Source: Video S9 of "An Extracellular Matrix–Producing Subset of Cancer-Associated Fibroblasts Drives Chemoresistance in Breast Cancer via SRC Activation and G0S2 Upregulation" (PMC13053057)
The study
The authors grow human triple-negative breast cancer cell lines in 3D collagen gels inside microfluidic "tumor-on-chip" devices, alone or with fibroblasts isolated from patients' breast tumors, add chemotherapy drugs, and film the cells for up to 72 h to follow their survival and death.

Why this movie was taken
It is the drug-treated condition without fibroblasts for the second cell line. Only MDA-MB-436 cancer cells are in the gel, with 2 µM doxorubicin in the medium. Cancer cells were pre-stained with a red live dye (CellTrace Yellow). Green is a caspase-3/7 reporter (CellEvent), which marks apoptotic cells. Grey is transmitted light. Single panel, 5x objective. The caption gives a length of 72 h; the clock printed in the frames runs from 0 h to 67 h over 68 frames, so about 1 h per frame (the methods state acquisition every 30 min). Scale bar 100 µm.

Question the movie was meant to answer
How do MDA-MB-436 cells cultured alone behave over about three days in doxorubicin, and does the apoptosis signal change, in which cells and when?

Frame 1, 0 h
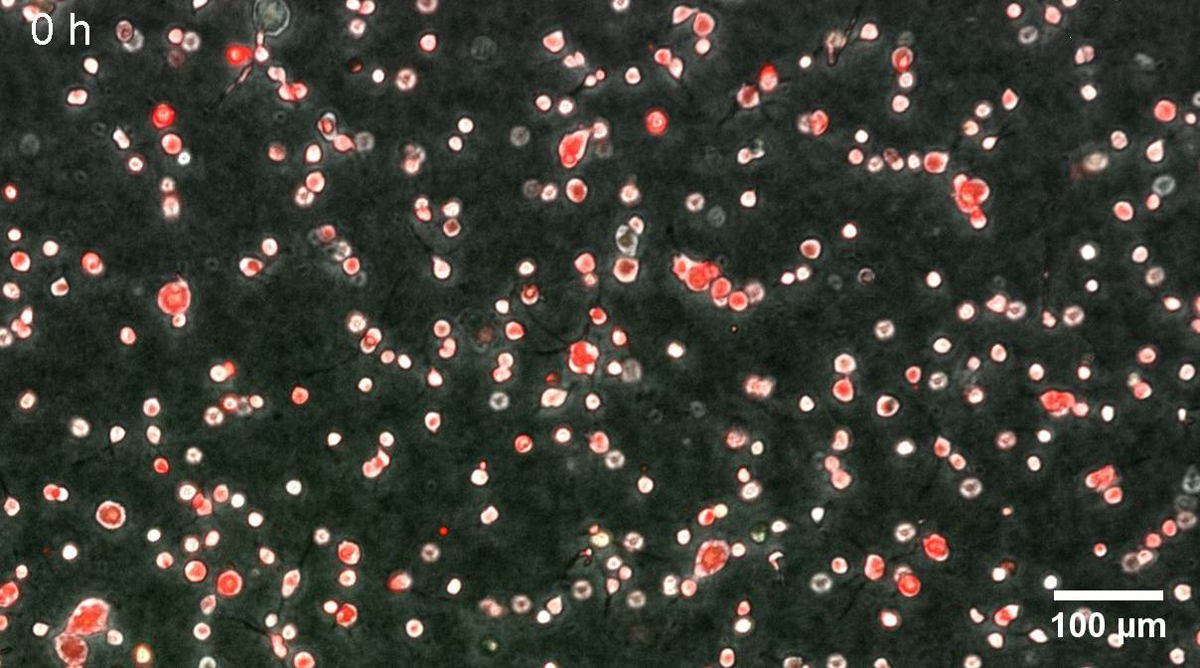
MDA-MB-436 cells sit singly or in small clumps in a collagen gel, with no fibroblasts to supply matrix contacts or survival signals. This triple-negative line is known to carry BRCA1 and TP53 mutations, so it should repair double-strand breaks poorly and lack a normal p53 response. Doxorubicin intercalates into DNA and traps topoisomerase II on cut strands. The breaks build up as cells transcribe, replicate and try to divide, so death usually takes many hours. If damage triggers the mitochondrial pathway, caspase-3/7 cleaves the CellEvent peptide and frees a dye that lights up on binding DNA. The movie tests when, and in how many cells, that happens.

At the start the population is largely non-apoptotic: most cells retain CellTrace and have smooth, refractile, intact outlines, while only a few scattered cells carry caspase signal, probably dying from handling or earlier stress rather than from the drug. Most cells are round, about 10–20 µm across, as expected soon after embedding, though a few already taper. Some much larger bodies may be multinucleate cells or tight clumps. Pale, dye-poor cells may be dead, weakly stained or out of focus. Doxorubicin's own orange-red fluorescence could later add to the CellTrace signal.

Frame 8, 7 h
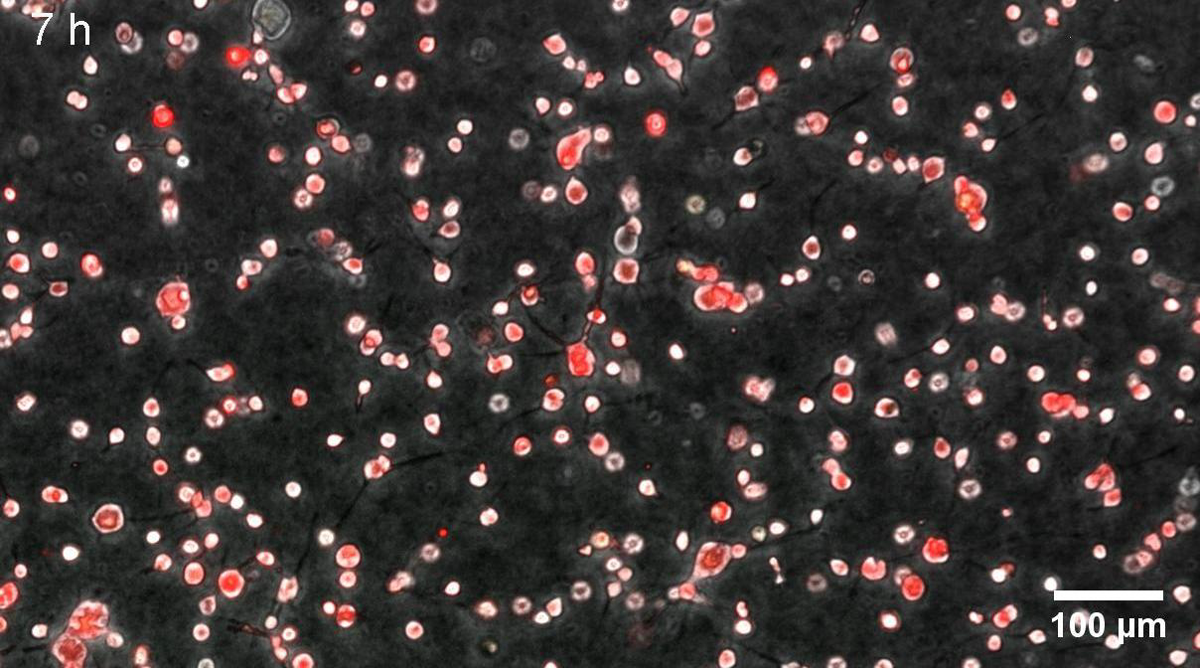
Over the first 7 h most MDA-MB-436 cells stay alive-looking: they keep CellTrace, smooth outlines and their places in the gel. Doxorubicin has probably entered them and begun trapping topoisomerase II, but the damage has not yet become widespread caspase activation.

Death is confined to isolated cells. A cell at the end of the elongated central clump gains caspase-3/7 signal by about 2–3 h, is bright at 4–6 h and fades by 7 h, while its neighbours remain negative and draw into a tighter mass. A single cell toward the upper left is positive from 3 h, peaks at 5 h and is nearly dark by 6 h. Activation is therefore cell-by-cell, and the signal is transient, perhaps because dying cells lose DNA-bound dye as they break down. Counting positives at one time would miss earlier deaths. Without an untreated comparison, these could be drug-sensitive or already stressed cells.

Other cells remain active. Two touching cells just above the large tapered cell in the lower centre become one round body by 2 h, so one may have engulfed or slid over the other. The tapered cell keeps its shape, while a dark strand reaching past the small cell at its tip becomes visible by 3 h and lengthens by 7 h. The strand carries no CellTrace, so it may be a very thin process or collagen pulled taut.

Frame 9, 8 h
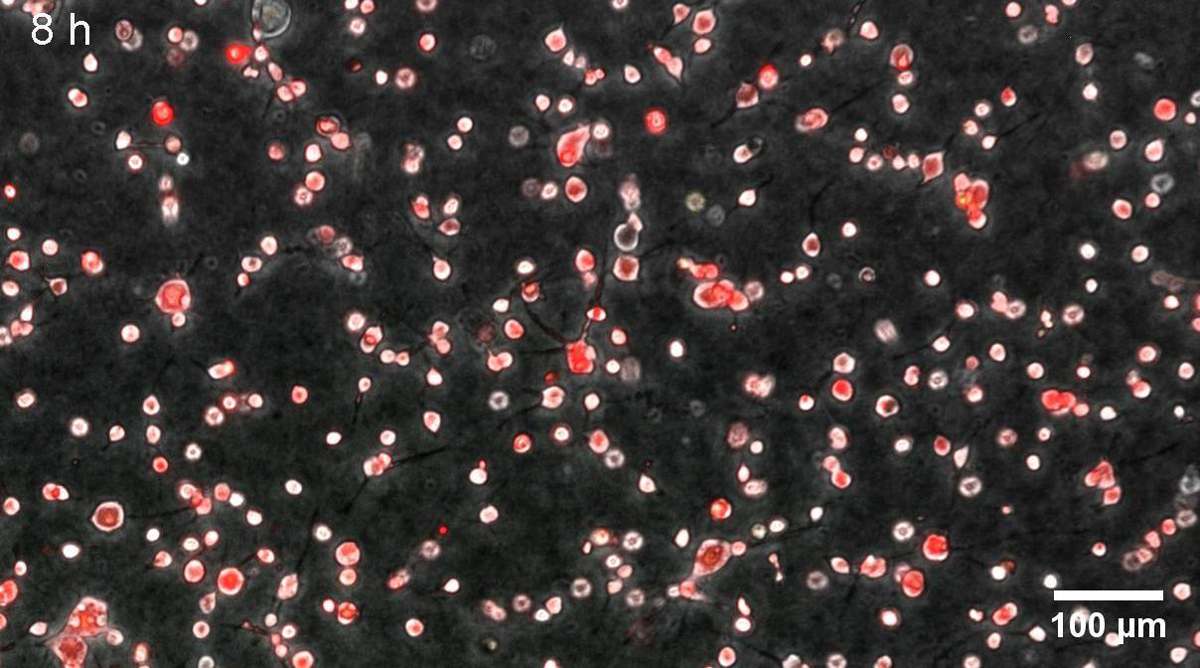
Little changed in this hour. Most MDA-MB-436 cells still hold CellTrace and intact outlines, and there is no clear new wave of caspase-3/7 activity, so the drug has not yet pushed the population as a whole into apoptosis.

The dying cell at the end of the central clump continues to lose reporter signal and looks smaller and paler, while the cells beside it stay negative. Its death has not visibly spread through the clump. A pale, dye-poor cell nearby keeps a faint caspase signal in both frames, so the signal does not fade at the same rate in every cell.

Several living cells keep a teardrop or angular body drawn out into thin processes, and the large branched cell left of the clump keeps its long arms. These shapes suggest that they still grip and pull on collagen. Any DNA damage accumulating in them is probably still below the level that triggers caspases, though neither marker measures it.

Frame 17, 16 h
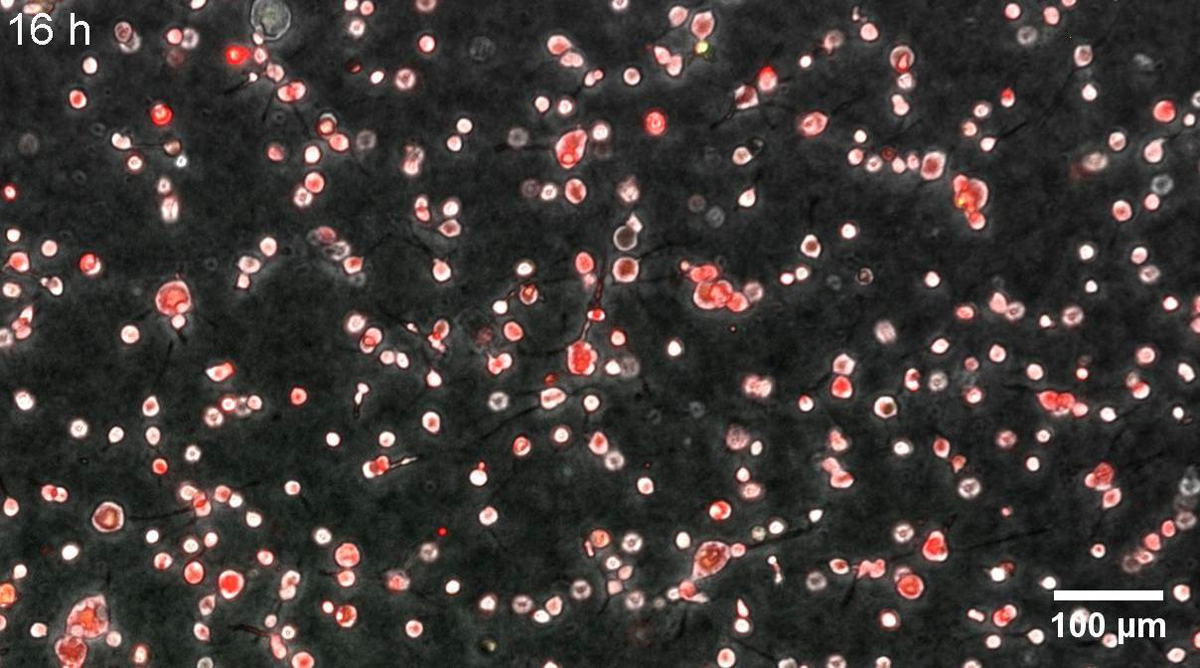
MDA-MB-436 apoptosis remains sporadic through 16 h: new deaths are scattered, with no population-wide caspase-3/7 wave. A small cell touching a larger one near the upper edge shows the order of events. It shrinks and loses its refractile rim at 13 h, carries mixed signal from 14 h and is clearly reporter-positive by 16 h, while its neighbour keeps its CellTrace and outline. A large cell at the lower left margin also gains a mixed signal from 14 h. A small, already shrivelled body toward the right flares for one hour only, at 10 h, and the pale cell near the central clump has lost its faint reporter signal, so deaths continue to drop out of the count. The faint haze in the lower left is background, not caspase activity.

Death is also visible as shape change. A pale teardrop cell in the right half holds its form until about 14 h, shortens by 15 h and is a small, irregular, CellTrace-bearing remnant at 16 h, without obvious reporter signal. Its shrinkage may precede caspase readout, as in the upper-edge cell, or it may have died another way.

Most cells stay intact, and some large ones still change shape. Damage is probably accumulating, but remains sublethal in most.

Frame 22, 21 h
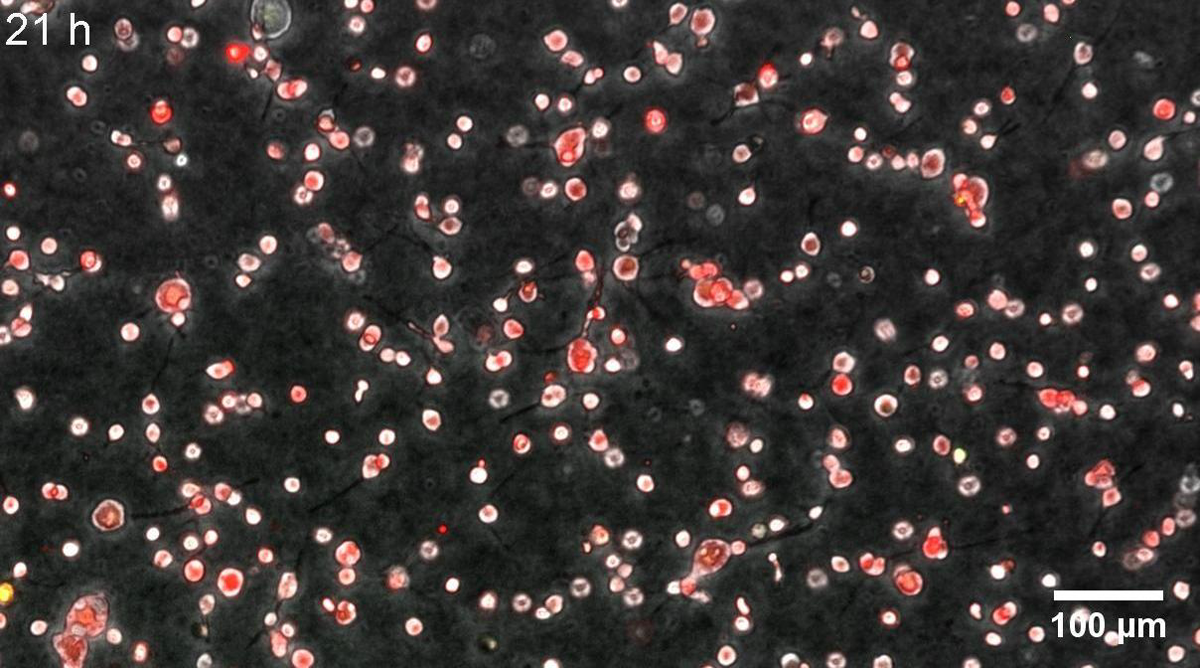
MDA-MB-436 cells are still dying one at a time at 21 h, with no synchronous response to doxorubicin. The teardrop cell in the right half that had shrunk by 16 h does activate caspases: it is mixed at 17 h, bright by 18 h and stays so, so its collapse came about an hour before reporter. The cell at the lower left margin strengthens its earlier mixed signal. Another small lower-left cell lights up at 18 h, dims by 19 h and is nearly dark by 21 h. The positive cell at the upper edge also fades after 17 h. Single snapshots therefore clearly undercount deaths, since some signals last only an hour or two.

The round, pale cell above the centre behaves differently. It has stayed smoothly rounded since about 8 h, then at 20–21 h constricts into smooth-edged pale lobes without reporter signal. This could be caspase-independent blebbing, or a cell held long in mitosis trying to cleave; in p53-mutant MDA-MB-231 cells doxorubicin is known to arrest mitosis and cause slippage (PMC7215480).

Most neighbours keep CellTrace and intact outlines. One cell left of centre has withdrawn its process, while another nearby has lengthened, so motility persists. Unequal drug damage or apoptotic threshold could explain the scattered timing.

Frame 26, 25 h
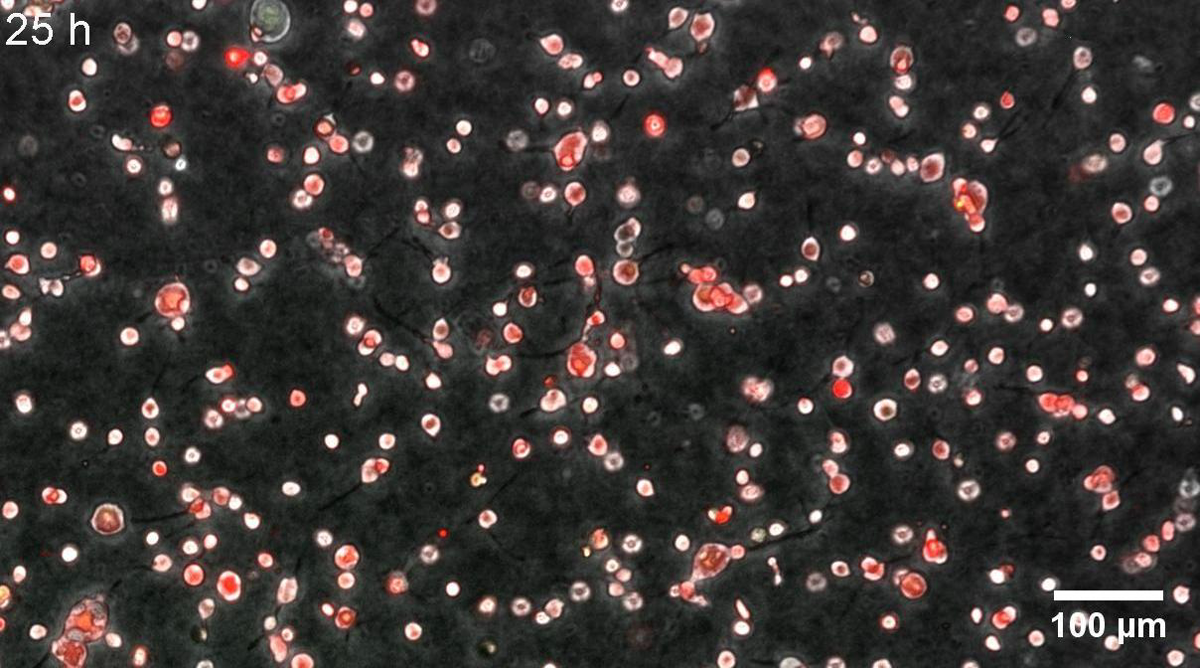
MDA-MB-436 cells keep dying individually as they pass 24 h in doxorubicin, and two deaths show the order of events. A small cell left of the lower centre stays round and refractile through 23 h, shrinks by 24 h and is a cluster of fragments gaining caspase-3/7 signal at 25 h. Just above the large tapered cell, the round body formed when two cells came together in the first hours holds its outline until 24 h, then collapses into an irregular, CellTrace-bright mass beside a small refractile piece, with at most a trace of reporter. Collapse can therefore precede clear reporter signal, probably because executioner caspases dismantle the cytoskeleton while cleaved dye is still building up on DNA.

The pale cell above the centre does not fall apart. Its lobes settle by 22–23 h into two smooth, round, reporter-negative bodies of unequal size, which fits an unequal or incomplete division better than death, although no nuclear label shows chromosomes.

Earlier deaths are finishing: the bright cell in the right half shrinks to a speck at 22 h and is almost gone by 25 h, and the lower-left margin cell loses most of its signal from 23 h. New activation roughly replaces what fades, so the visible positive count stays low while losses accumulate.

Most cells, including the large ones, remain intact. They may be arrested or tolerating damage, but neither marker distinguishes these states.

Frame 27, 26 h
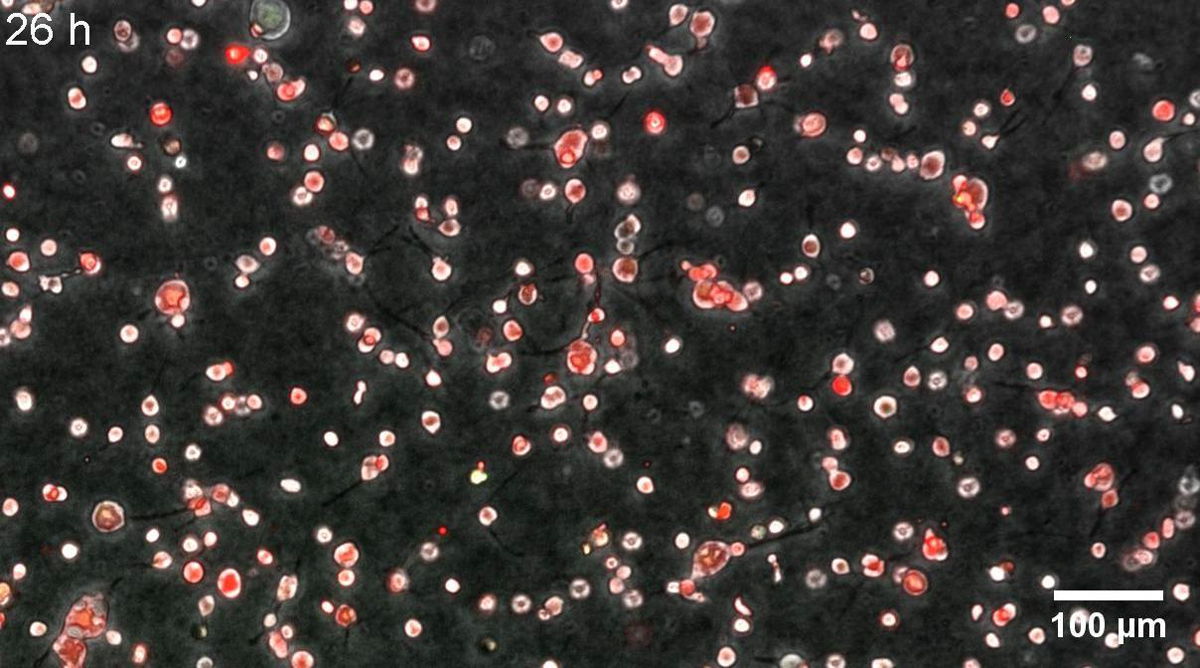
MDA-MB-436 death is advancing within cells already committed to it, with no clear new wave of activation at 26 h. The fragmented cell left of the lower centre is now more strongly caspase-3/7-positive and shows little CellTrace. Its reporter keeps rising after the body has broken up, which fits cleaved dye still accumulating on DNA.

The collapsed cell above the large tapered cell lags behind: it stays irregular and CellTrace-bright, with only a weak reporter signal beginning at one edge. An hour after collapse it has not become strongly positive, so slow caspase activity, slow dye build-up or another form of death all remain possible. A small cell to the left of the tapered cell shifts from mixed signal toward reporter as its CellTrace weakens, probably as its cytoplasm breaks down or leaks.

The tapered cell keeps its outline among these dying neighbours, as does most of the population, so sensitivity to the drug still appears to vary from cell to cell.

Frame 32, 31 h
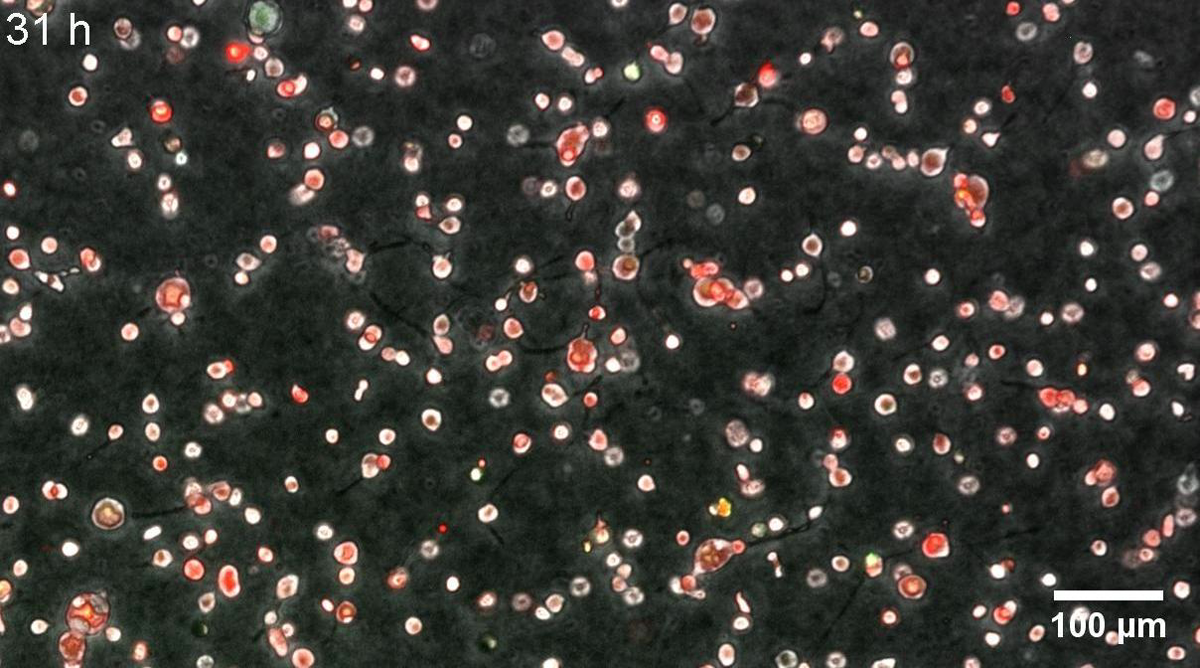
MDA-MB-436 cells continue to enter apoptosis one by one, and one death shows how slowly the reporter can build after collapse. The irregular cell above the large tapered cell, whose signal was only beginning at 26 h, brightens every hour and is strongly mixed with CellTrace by 31 h, six hours after collapsing. Its caspases were therefore active soon after collapse; slow cleavage or slow dye binding probably explains the long rise.

Other cells run faster. A small cell near the upper centre turns positive at 30 h, and one in the lower right lights up only at 31 h, with signal on one side of its body. Meanwhile the fragmented cell left of the lower centre stays bright to about 29 h, then fades and shrinks.

The giant pale cell at the upper edge begins to fail: at 28–30 h its body shrinks away from its former outline while a weak, diffuse reporter signal rises. The giant lower-left cell also pulls its irregular body into a rounder form by 30–31 h. Pale round compartments, visible in it since about 14 h, have enlarged between strands of CellTrace-bright cytoplasm, so it is probably vacuolated or holds engulfed cells. Its interior gains a weak mixed signal, but no clear activation. Most other cells remain intact, so there is still no synchronous wave.

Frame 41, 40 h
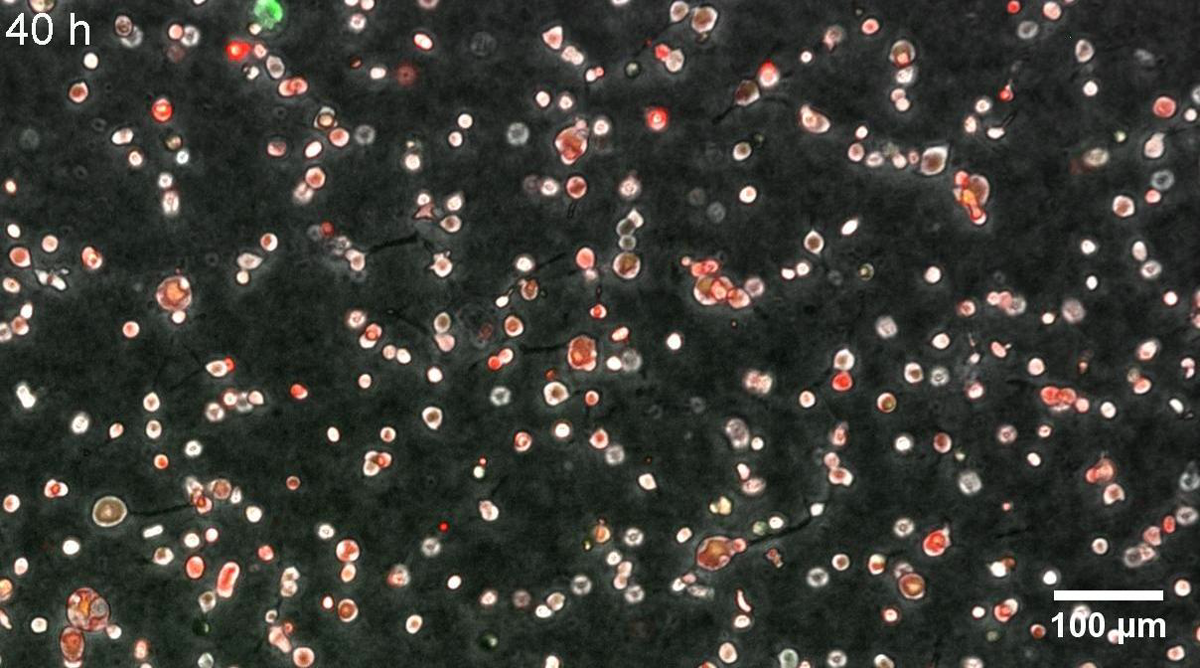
MDA-MB-436 apoptosis stays scattered through 40 h, but it now clearly includes one of the very large cells. The giant pale cell at the upper edge, already shrunken with weak, diffuse reporter at 31 h, holds that state through 38 h. At 39 h it becomes intensely caspase-3/7-positive throughout, and by 40 h the signal is already falling as the body turns irregular. Roughly ten hours thus separate shrinkage from full reporter. Low caspase activity may have smouldered, although early membrane leakiness could also explain the weak phase. Large size, perhaps from failed division, delays death at most in this cell.

Elsewhere, signals turn over. The collapsed cell above the tapered cell stays bright to about 34 h, then pales. The lower-right cell dims after 31 h, and a small cell near the upper right is bright at 35–36 h but faint by 38 h.

Many intact cells also change more slowly: a weak, diffuse mixed signal grows inside them. A cell near a CellTrace-bright pair shows it from 34 h, and the tapered cell develops a single rounded, brighter centre while its body rounds up. Doxorubicin held in nuclei, low caspase activity or autofluorescence could each cause this, so it should not be counted as apoptosis. Most cells remain intact, so there is still no synchronous wave.

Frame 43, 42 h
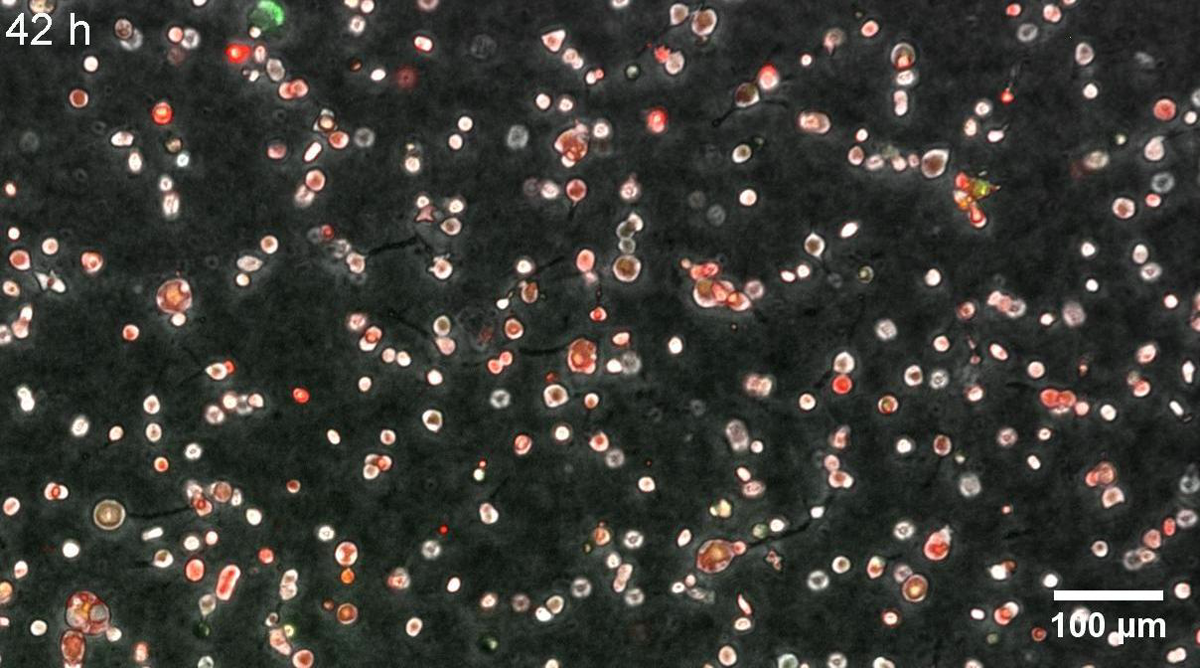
MDA-MB-436 cells are still committing to apoptosis one at a time, and a second large cell now goes, this time quickly. The big pale cell beside the CellTrace-bright cells in the upper right is smooth and rounded at 40 h. By 41 h it has collapsed into a jagged body with caspase-3/7 signal, which strengthens at 42 h. Here collapse and reporter appear within the same hour, unlike the giant upper-edge cell, which stayed shrunken for about ten hours before full signal, so the lag varies from cell to cell. Its CellTrace-bright neighbours do not become clearly reporter-positive, so the death has not visibly spread by contact.

Two small lower-left cells follow the more usual order. One shrinks at 40 h, is mixed at 41 h and reporter-positive at 42 h. The other shrinks at 41 h and gains mixed signal at 42 h, probably early caspase activation, although doxorubicin fluorescence might contribute. The giant cell at the upper edge is fading, its reporter reduced to a weaker, uneven patch as it breaks down.

The tapered cell and most others stay intact.

